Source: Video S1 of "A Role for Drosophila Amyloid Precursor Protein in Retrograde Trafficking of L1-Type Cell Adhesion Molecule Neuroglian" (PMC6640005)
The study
The authors use the giant fiber (GF) neurons of adult Drosophila, which have a very wide axon, to ask what the fly homolog of Amyloid Precursor Protein (APPL) does in axonal transport. They film labelled vesicles in living axons of isolated central nervous systems from 3-5-day-old flies.

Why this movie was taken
It looks at two tagged proteins in the same GF axon, imaged by confocal microscopy in the cervical connective. The axon co-expresses APPL-GFP (taken to be green) and the L1-type cell adhesion molecule Neuroglian, Nrg-mCherry (taken to be magenta); overlap of the two would look whitish. Labels mark the soma side at left and the synapse side at right, so leftward is retrograde and rightward anterograde. A short section of axon was photobleached before recording to reduce Nrg background from the axonal membrane. Single panel; acquired at 1 frame per second. No clock or scale bar is seen in the frames shown.

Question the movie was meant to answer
Do vesicles carrying APPL and vesicles carrying Nrg move together or separately, and in which direction does each kind move?

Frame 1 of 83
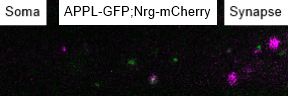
The giant fiber axon is a long-distance supply line. Its soma makes transmembrane proteins such as APPL and Neuroglian and packs them into vesicles. In axons generally, kinesins carry vesicles along microtubules toward the synapse, while dynein returns endosomes and degradative organelles to the soma. Neuroglian also sits in the axonal membrane as an adhesion molecule, so an Nrg-mCherry punctum could be a new delivery or protein retrieved by endocytosis. The experiment asks whether APPL and Neuroglian share carriers and which way each kind travels.

At this moment the axon holds a sparse, mostly separate set of cargoes. Several small APPL-GFP puncta lack obvious Nrg signal, and one small Nrg punctum lies alone toward the soma. Two much larger Nrg bodies sit toward the synapse with little APPL; their size suggests endosomes, lysosomes or clustered vesicles rather than single transport carriers. One mid-axon body carries both proteins, so sorting is not absolute. Another APPL punctum abuts a small Nrg spot near the synaptic side, which may be mere proximity, or one carrier displaced between channel exposures. Bleaching the membrane Nrg makes these carriers visible, with a faint haze remaining toward the synapse. A single frame cannot reveal direction.

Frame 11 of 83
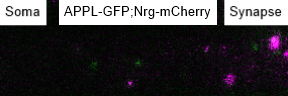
Motors are now hauling APPL and Neuroglian largely in separate carriers, with each protein moving both ways. The small Nrg punctum nearest the soma runs steadily anterograde, crossing about half of this axon stretch in ten seconds, probably on kinesin. An APPL carrier goes retrograde at roughly half to two-thirds of that speed, most simply read as passing a slower APPL vesicle without stopping; dynein is the likely motor. A dimmer APPL punctum heads toward the synapse, so APPL is not purely retrograde.

Sharing also occurs, in slower cargo. The mid-axon body carrying both proteins moves about 8% of the stretch toward the soma, then pauses, its APPL-GFP dipping at the end, perhaps from uneven signal. A much fainter speck nearer the synapse, with both labels, covers a similar distance the same way. The abutting pair separates: Nrg leaves retrograde while APPL barely moves, which favours two carriers. The large Nrg bodies stay put, consistent with docked or stalled endolysosomes. APPL signal enters from the synaptic edge and spreads over the one nearest the synapse, which showed none at first, so an APPL-bearing structure is probably sliding across it.

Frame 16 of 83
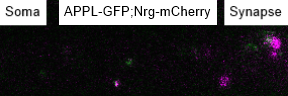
Traffic through this stretch is now mostly toward the soma, at clearly different speeds. One APPL carrier without visible Nrg runs retrograde in every frame, fading as it goes and covering over three times the distance of the mixed APPL/Nrg body. A second APPL vesicle only creeps the same way. Dynein probably drives both, with more frequent pauses or opposing motors slowing the second.

The mixed body resumes its soma-ward movement and its APPL-GFP signal returns, so the earlier dimming was not loss of APPL. Its two proteins travel together, as expected of an endosome.

The large mid-axon Nrg body slips retrograde late in the interval, while the one nearest the synapse stays. A smaller Nrg body enters from the synaptic edge and moves in beneath the latter. The APPL signal that had already spread over the large body now slides out on its soma side with Nrg overlap, so it most simply belongs to a separate structure passing across. The anterograde Nrg punctum meets an oncoming Nrg spot, emerges on its synaptic side, slows and is lost from view; such crossings without merging suggest separate tracks.

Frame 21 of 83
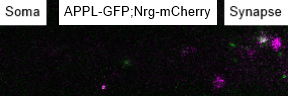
Retrograde transport now dominates for both proteins, with no anterograde carrier I can follow confidently. Beside the large Nrg body nearest the synapse, the structure carrying both APPL and Neuroglian draws slowly toward the soma until a gap opens, while the Nrg-rich body holds still. They are therefore separate organelles. Because the APPL signal came in from the synaptic edge and slid across the large body, passing now looks more likely than budding.

The small mixed body also keeps moving soma-ward with both proteins aboard. Dynein-driven endosomes holding retrieved APPL and Neuroglian would explain this, but no endosomal marker is present.

Carriers dominated by one protein share the direction but not the pace. The fast APPL vesicle exits toward the soma, more APPL puncta advance from the synaptic side, and the smaller Nrg body, which never overlaps APPL for long, leaves its large neighbour as a diffuse patch. The mid-axon APPL vesicle barely moves, and the large mid-axon Nrg body slips retrograde, then nearly stalls, probably from intermittent motor engagement.

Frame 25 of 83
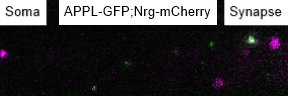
Neuroglian supply from the soma probably resumes while APPL keeps moving back toward it. In the last second a bright Nrg body with no visible APPL appears at the soma-side edge, most simply a kinesin-driven carrier entering anterograde, although one frame cannot exclude arrival from another focal plane.

Three APPL puncta with little Nrg run retrograde. One moves at a steady pace and overtakes a neighbour that hesitates, runs, then slows again; the third, nearest the synapse, speeds up. Different dynein engagement or opposing motors could explain this.

The larger mixed body keeps moving soma-ward, already clear of the stationary Nrg-rich one, and becomes more compact and richer in apparent APPL, perhaps through focus rather than gain of protein. The small mixed body slows and then stops, its Nrg dimming, so shared carriers also pause. The mid-axon APPL vesicle and large Nrg body make no net progress: the Nrg body only jitters, as if tethered or held by balanced motors.

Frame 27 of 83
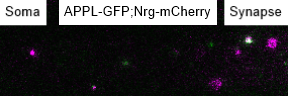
Kinesin is probably driving the bright Neuroglian carrier into this stretch from the soma side: it advances toward the synapse in both one-second steps, covering about a tenth of the visible axon with little slowing. That settles the earlier doubt, because this is a real anterograde carrier. It shows no APPL-GFP, so at least this Neuroglian supply travels without detectable APPL.

Retrograde traffic continues alongside it, but more slowly. The diffuse Nrg body below the large mixed one moves soma-ward, faster in the second step, and becomes compact, perhaps by coming into focus. A small APPL punctum runs the same way, then fades beyond confident tracking, while the brighter APPL vesicle pauses.

The large mixed body and its Nrg-rich neighbour both creep soma-ward at similar rates, so the latter is no longer strictly stationary. Slight axon movement could contribute, although the paused APPL vesicle and small mixed body make no net progress, arguing against uniform drift.

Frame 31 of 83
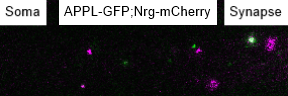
Kinesin and dynein are probably running cargo past each other here, with the two proteins still mostly in separate carriers. The bright Nrg carrier from the soma side keeps going anterograde in every step, crossing about a fifth of this stretch in four seconds without visible APPL. An APPL punctum entering from the synaptic side runs retrograde at nearly the same speed and dims at the end.

The compact Nrg body that came from the synaptic edge and passed beneath the mixed one also runs soma-ward, at about two-thirds of that pace. It closes on the bright APPL vesicle, which stays paused for a second, then accelerates retrograde and brightens. They end almost touching but remain distinct, so this is proximity so far, perhaps on neighbouring microtubules.

The small mixed body resumes its slow retrograde movement, so its stop was a pause. The large mixed body instead slips slightly toward the synapse while its Nrg-rich neighbour holds nearly still, which would fit opposing motors or loose tethering. The mid-axon APPL vesicle remains parked.

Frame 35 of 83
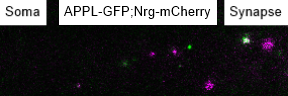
Motors are moving APPL and Neuroglian independently, even where their carriers meet. The compact Nrg body runs retrograde past the bright APPL vesicle, which slows to a stop and is left behind. Their near-contact was therefore a passing encounter. The Nrg body itself then loses most of its speed over the last two seconds, probably as dynein disengages or an opposing motor pulls.

The Nrg carrier from the soma side keeps an almost constant anterograde pace, crossing another fifth of this stretch with no visible APPL. It passes the parked mid-axon APPL vesicle without shifting it, as expected if it uses a different microtubule.

A faint APPL punctum runs retrograde at about four-fifths of that speed, passing the stalled APPL vesicle. Similar cargo thus behaves differently in the same place, which points to motor regulation on each vesicle rather than a general block.

Both mixed bodies creep soma-ward, the larger mostly in the last two seconds. The large Nrg bodies also slip that way, so slight axon drift may contribute.

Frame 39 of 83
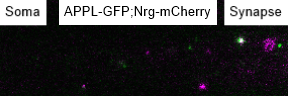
Kinesin and dynein carry two Neuroglian vesicles straight past each other. The anterograde carrier and the compact retrograde Nrg body overlap for about one second, then separate, each most simply keeping its own direction; an exchange of material or a rebound is less likely because the anterograde pace stays nearly constant over another fifth of the axon stretch. That carrier dims, probably leaving focus, and passes the stalled APPL vesicle without moving it. The retrograde Nrg body makes three steady steps before slowing again, so its earlier slowdown was a pause.

The small mixed body first creeps soma-ward, then reverses toward the synapse, so its motor balance can switch. Its APPL signal is now faint, down much further than its Nrg, so it is becoming an Nrg body by label. The large mid-axon Nrg body keeps slipping soma-ward and contracts from a broad cluster to a compact spot, through clustering or focus. The larger mixed body also slips soma-ward while the Nrg-rich body near the synapse does not follow, which weakens my suggestion of axon drift.

A bright APPL vesicle enters from the synaptic side and takes one retrograde step, with no visible Nrg.

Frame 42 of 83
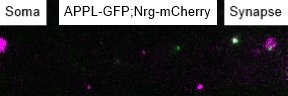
Another Neuroglian load appears at the soma-side edge in the last second. It is larger and brighter than the carriers running before it and shows no visible APPL. A large kinesin-driven carrier or vesicle cluster entering anterograde is likely, but one frame cannot establish its direction.

The earlier Nrg carrier keeps its anterograde pace beneath the large mixed body, which continues soma-ward undisturbed, then fades into a diffuse patch, probably leaving focus. A faint APPL punctum probably also travels anterograde, slightly slower and on its own path, so APPL delivery need not share Neuroglian's carrier.

The bright APPL vesicle from the synaptic side moves retrograde onto the large Nrg body while slowing and dimming. It may be passing, docking or fusing; overlap alone cannot distinguish these. The stalled APPL vesicle restarts retrograde, so its stop was a pause. The small mixed body, with little APPL signal left, keeps creeping toward the synapse by about 2% of the stretch, and the compact Nrg body merely creeps soma-ward, consistent with intermittent motor engagement.

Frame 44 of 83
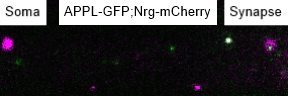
Kinesin has probably carried both proteins into this stretch from the soma, but in separate cargoes at different speeds. The large Nrg body comes fully into view moving toward the synapse, so it is an anterograde cargo; most of its advance falls in the first second before it nearly stalls. A dim APPL punctum without visible Nrg appears beside it and moves ahead by roughly 4% of the visible axon in the next second. This strengthens the case that APPL can be delivered independently of Neuroglian.

Near the synapse, the APPL vesicle that ran onto the large Nrg body stays there through both steps. Passing straight through now looks less likely than stopping or docking, although fusion remains unproven.

The large mixed body moves retrograde with both proteins aboard, somewhat faster in the second step, and the restarted APPL vesicle continues the same way but slows. The compact Nrg body creeps soma-ward as it fades, perhaps leaving focus, while the small mixed body continues slowly toward the synapse. Opposite motion at the same time favours local motor control over axon drift.

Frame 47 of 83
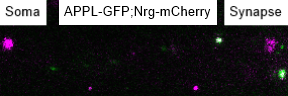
Kinesin is probably delivering APPL on its own here. The dim APPL punctum near the soma runs anterograde in all three steps, covering about 12% of the visible axon at a near-constant pace without visible Nrg. The large Nrg body it left behind stays stalled, so the two proteins are moving independently even side by side.

Near the synapse, the APPL vesicle slides off the synaptic side of the large Nrg body and clears it within about two seconds. It most simply reversed direction, which corrects my leaning toward docking: any contact was brief, and fusion now looks unlikely.

A large APPL-rich body also carrying Nrg enters from the synaptic edge and moves soma-ward. Its size and mixed content fit a dynein-driven endosome or endolysosome. The older large mixed body keeps going retrograde but slows at each step, and the restarted APPL vesicle also slows and dims. The small body that had lost most of its APPL signal stops and turns soma-ward again, so its anterograde excursion was temporary; the compact Nrg vesicle almost pauses. So far, the clearest shared carriers travel mainly retrograde, while the recent anterograde runs carry one detectable protein each.

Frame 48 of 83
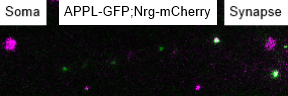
Kinesin and dynein are probably working at once on the newest APPL cargoes, in opposite directions. The APPL punctum nearest the soma keeps its anterograde pace, advancing another 4% of the visible axon with no detectable Nrg. The large Nrg body it left behind creeps only about 1% the same way, so its stall was not complete.

Near the synapse, the APPL-rich body that also carries Nrg moves retrograde by about 2% of the axon, roughly two to three times the step of the older large mixed body. Both keep their two proteins together, which continues to fit dynein-driven endosomes. The APPL vesicle that cleared the large Nrg body goes on toward the synapse and nearly leaves view, supporting a true reversal over a brief rebound.

The restarted APPL vesicle slips slightly soma-ward, while the mid-axon APPL vesicle stays parked. The small formerly mixed body, now mostly Nrg by label, and the compact Nrg vesicle step soma-ward while the contracted mid-axon Nrg body steps toward the synapse, again arguing against axon drift.

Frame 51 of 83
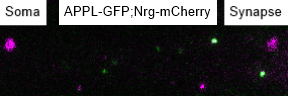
Kinesin probably continues to carry APPL toward the synapse without detectable Neuroglian. The APPL punctum from the soma side covers about 14% of the visible axon in three nearly equal steps, now closing on the parked mid-axon APPL vesicle. The large Nrg body it left behind makes no further advance and slips back very slightly, so its earlier anterograde movement was brief.

Dynein probably restarts the compact Nrg vesicle that had nearly paused: faint but trackable, it runs retrograde by about 8% of the axon and passes the parked APPL vesicle from the other side without moving it. The newer APPL-rich body that also holds Nrg goes the same way with shortening steps totalling about 5%, its two proteins together, while the older large mixed body creeps by only about 1–2%.

The small formerly mixed body moves steadily retrograde, and the mid-axon Nrg body steps anterograde, then nearly stops, so Neuroglian cargoes still travel both ways. The APPL vesicle that reversed near the synapse leaves view within the first second, completing its anterograde exit.

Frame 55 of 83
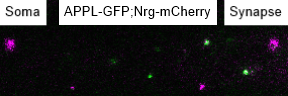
Kinesin probably keeps carrying APPL toward the synapse without detectable Neuroglian. The APPL punctum from the soma side covers about 16% of the visible axon in four steps, the last two somewhat faster. It draws level with the parked mid-axon APPL vesicle in the first second and is beyond it in the next, without dislodging it. Nrg carriers have passed the same vesicle in both directions, so it is not blocking traffic; separate microtubule tracks in this wide axon could explain that. The compact Nrg vesicle continues retrograde by about 6%, flickering in and out of view.

Both bodies carrying APPL and Nrg continue soma-ward, as expected of dynein-driven endosomes. The newer one covers about 6% of the axon, with its longest step last; a faint Nrg patch trails it at the end, either shed material or a neighbouring vesicle. The older body advances about 3%, and its Nrg signal drops sharply while its APPL dims only slightly and the large Nrg body near the synapse does not dim. Focus or loss of Nrg could explain this.

The small formerly mixed body creeps retrograde, the mid-axon Nrg body stays stalled, the other large Nrg bodies barely move, and the restarted APPL vesicle has stopped again.

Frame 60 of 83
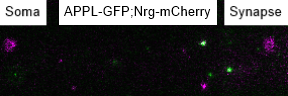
Kinesin probably keeps driving APPL toward the synapse without detectable Neuroglian. The APPL punctum that entered from the soma side covers another fifth of the visible axon, fastest in the first two seconds and then somewhat slower. It runs past the mid-axon Nrg body without pausing, carrying it along or picking up visible Nrg, so close proximity alone does not merge the cargoes.

Nrg still returns alone: the compact Nrg vesicle reappears well ahead on its retrograde course, about 9% of the axon closer to the soma. The newer body carrying both proteins travels the same way by about 6%, but nearly stops by the end, probably as dynein engagement weakens. The faint Nrg patch keeps trailing a few percent of the axon behind it, so it travels with the body or on the same track; shedding remains unproven. The older mixed body mostly jitters.

A faint APPL punctum emerges on the soma side of the large Nrg body near the synapse and moves away, most simply after passing across it. The restarted APPL vesicle makes another short retrograde run, confirming its stop was a pause. A diffuse APPL patch also appears at the soma-side edge and sharpens slightly inward, perhaps a new anterograde load.

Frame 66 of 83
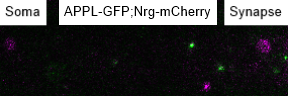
Kinesin is probably hauling two APPL cargoes toward the synapse, neither with detectable Neuroglian. The APPL punctum that has crossed the axon keeps a near-constant pace over another 23% of this stretch, slipping past the newer mixed body within two seconds without slowing or joining it. So vesicles sharing APPL still stay separate organelles. The diffuse APPL patch from the soma side also advances, by about 14%, which supports a new anterograde load, though blurred by lying out of focus.

Dynein probably draws both mixed bodies the other way. The older moves in small steps, about 4% in all, so its jitter was a pause; the newer holds briefly, then restarts and covers about 3% with both proteins aboard. A faint APPL punctum also runs retrograde, then fades. The compact Nrg vesicle fades near the soma side after crossing most of the stretch alone, and the small formerly mixed body edges the same way.

The parked APPL vesicle stays put. The Nrg body near the synapse slips soma-ward while its mid-axon counterpart edges oppositely, again arguing against drift. A bright APPL punctum appears at the synaptic edge, direction unknown.

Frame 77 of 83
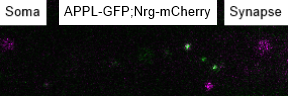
Dynein is probably pulling APPL from the synaptic side toward the soma while kinesin carries other APPL the opposite way, neither with clear Neuroglian signal. The bright APPL punctum at the synaptic edge proves retrograde: it covers about 29% of the visible axon, hesitates part-way, then runs faster over the last four seconds and passes the newer mixed body without joining it. A fainter APPL punctum also heads soma-ward, passing close to the older mixed body before slowing and fading.

The diffuse APPL patch advances anterograde by about 31% at a nearly steady pace and crosses the parked APPL vesicle without displacing it. That confirms it as a moving load, probably out of focus. The earlier anterograde APPL punctum is gone, as expected if it left toward the synapse.

The newer mixed body makes a short retrograde run and stalls, while the older merely creeps; both keep their two proteins. The small formerly mixed body, now showing mainly Nrg, moves soma-ward, faster late on, so it is not independent evidence that Neuroglian returns alone.

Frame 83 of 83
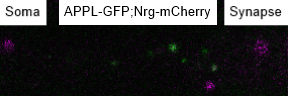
Kinesin probably drives the diffuse APPL load straight through oncoming traffic: it advances about 20% of the visible axon toward the synapse at a nearly constant pace. It overlaps the older mixed body and the retrograde APPL punctum for one or two seconds, then emerges beyond both. Its steady speed favours passing over fusion or exchange, though a small transfer could go unseen.

The retrograde APPL punctum covers about 8% of the axon in three seconds, then stops where the three meet and stays stopped after the others move on. Crowding might have contributed, but motor disengagement is as likely. The older mixed body instead speeds up toward the soma, so its creep was temporary. A fainter APPL punctum and the small formerly mixed body, now dim, also return, while the newer mixed body and mid-axon Nrg body stay stalled.

Across the movie, APPL and Neuroglian travel mostly in separate carriers, each in both directions. Bodies holding both move predominantly soma-ward, fitting shared retrograde endosomes, though their identity is unproven without a marker.

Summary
The giant fiber soma supplies transmembrane proteins to a distant synapse; motors, probably kinesin outward and dynein homeward, move them in vesicles past each other. At one frame per second, frame numbers approximate seconds. A small Neuroglian (Nrg) carrier ran anterograde over frames 1–14 while APPL moved mainly retrograde. Retrograde traffic dominated until about frame 24. A bright Nrg carrier then entered from the soma side and crossed most of this stretch by frame 42, without visible APPL. Another Nrg vesicle went the other way, with pauses, from the synaptic edge at frame 11 to near the soma side at frame 62. A large Nrg body entered at frames 42–44 and almost immediately stalled. One APPL vesicle ran anterograde without Nrg over frames 43–66, and a diffuse APPL load did so from about frame 60 to the end. Other APPL vesicles returned meanwhile, clearest at frames 66–77. Bodies carrying both proteins travelled mostly soma-ward, fitting endosomes: the large one crossed about a quarter of the stretch over frames 27–83, and another entered at frames 45–47. The mid-axon Nrg body slipped about 12% soma-ward by frame 46, contracting to a compact spot, then edged partly back; the others and one APPL vesicle shifted less.

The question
The movie answers this partly: clearly for separate movement, less so for direction. Most small APPL and Nrg vesicles move independently, and each kind travels both ways. Nrg alone runs anterograde at frames 1–14 and 25–42, and retrograde at 11–62; the bright anterograde and the long retrograde Nrg vesicles average no APPL signal above background. APPL alone runs retrograde at frames 1–16, 20–61 and 66–77, and anterograde at 43–83. Separation is not absolute: a few bodies hold both proteins and move predominantly retrograde (from frame 1 to the end). A small one reversed over frames 38–45, after most of its APPL signal had faded. I saw no convincing anterograde carrier holding both. One axon and few vesicles cannot establish directional bias, a weak second label could go undetected, and in these axons GFP-tagged Nrg shows relatively more retrograde vesicles than mCherry-tagged Nrg [PMC5570280], so the tag itself may matter.

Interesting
1. The shared bodies change their apparent composition in opposite ways. The older one goes from roughly equal signals to about threefold APPL, its Nrg dropping about 40% around frames 50–55; the newer stays APPL-dominated throughout. The small one instead loses about three-quarters of its APPL signal by frame 39, more than its Nrg or the nearly parked APPL vesicle loses. Uniform bleaching cannot explain both. Sorting, proteolysis or GFP quenching by acid, if the tag ends up inside, could contribute; so could focus, since Nrg-only bodies also dim unevenly. Confidence is moderate for the pattern, low for the cause. Test with endolysosomal markers, pH-insensitive tags and focal stacks.

2. Clear anterograde runs are steadier than many retrograde ones, which pause and restart (frames 11–62, 66–83). Earlier work on Nrg here found slow retrograde vesicles with varying speed and fast ones with mostly consistent speed [PMC5570280]. Retrograde cargo may have less stable motor engagement or opposing motors. Confidence is moderate for the pattern, low for the cause. Test by tracking many axons and partially reducing kinesin or dynein.

3. Moving vesicles pass the nearly parked APPL vesicle in both directions without displacing it (frames 31–35, 48–55, 66–77). Separate microtubules in this wide axon, or local tethering, could explain that. I am fairly sure of the passing, unsure of the mechanism. Test with fast volumetric imaging of microtubules and cargo.

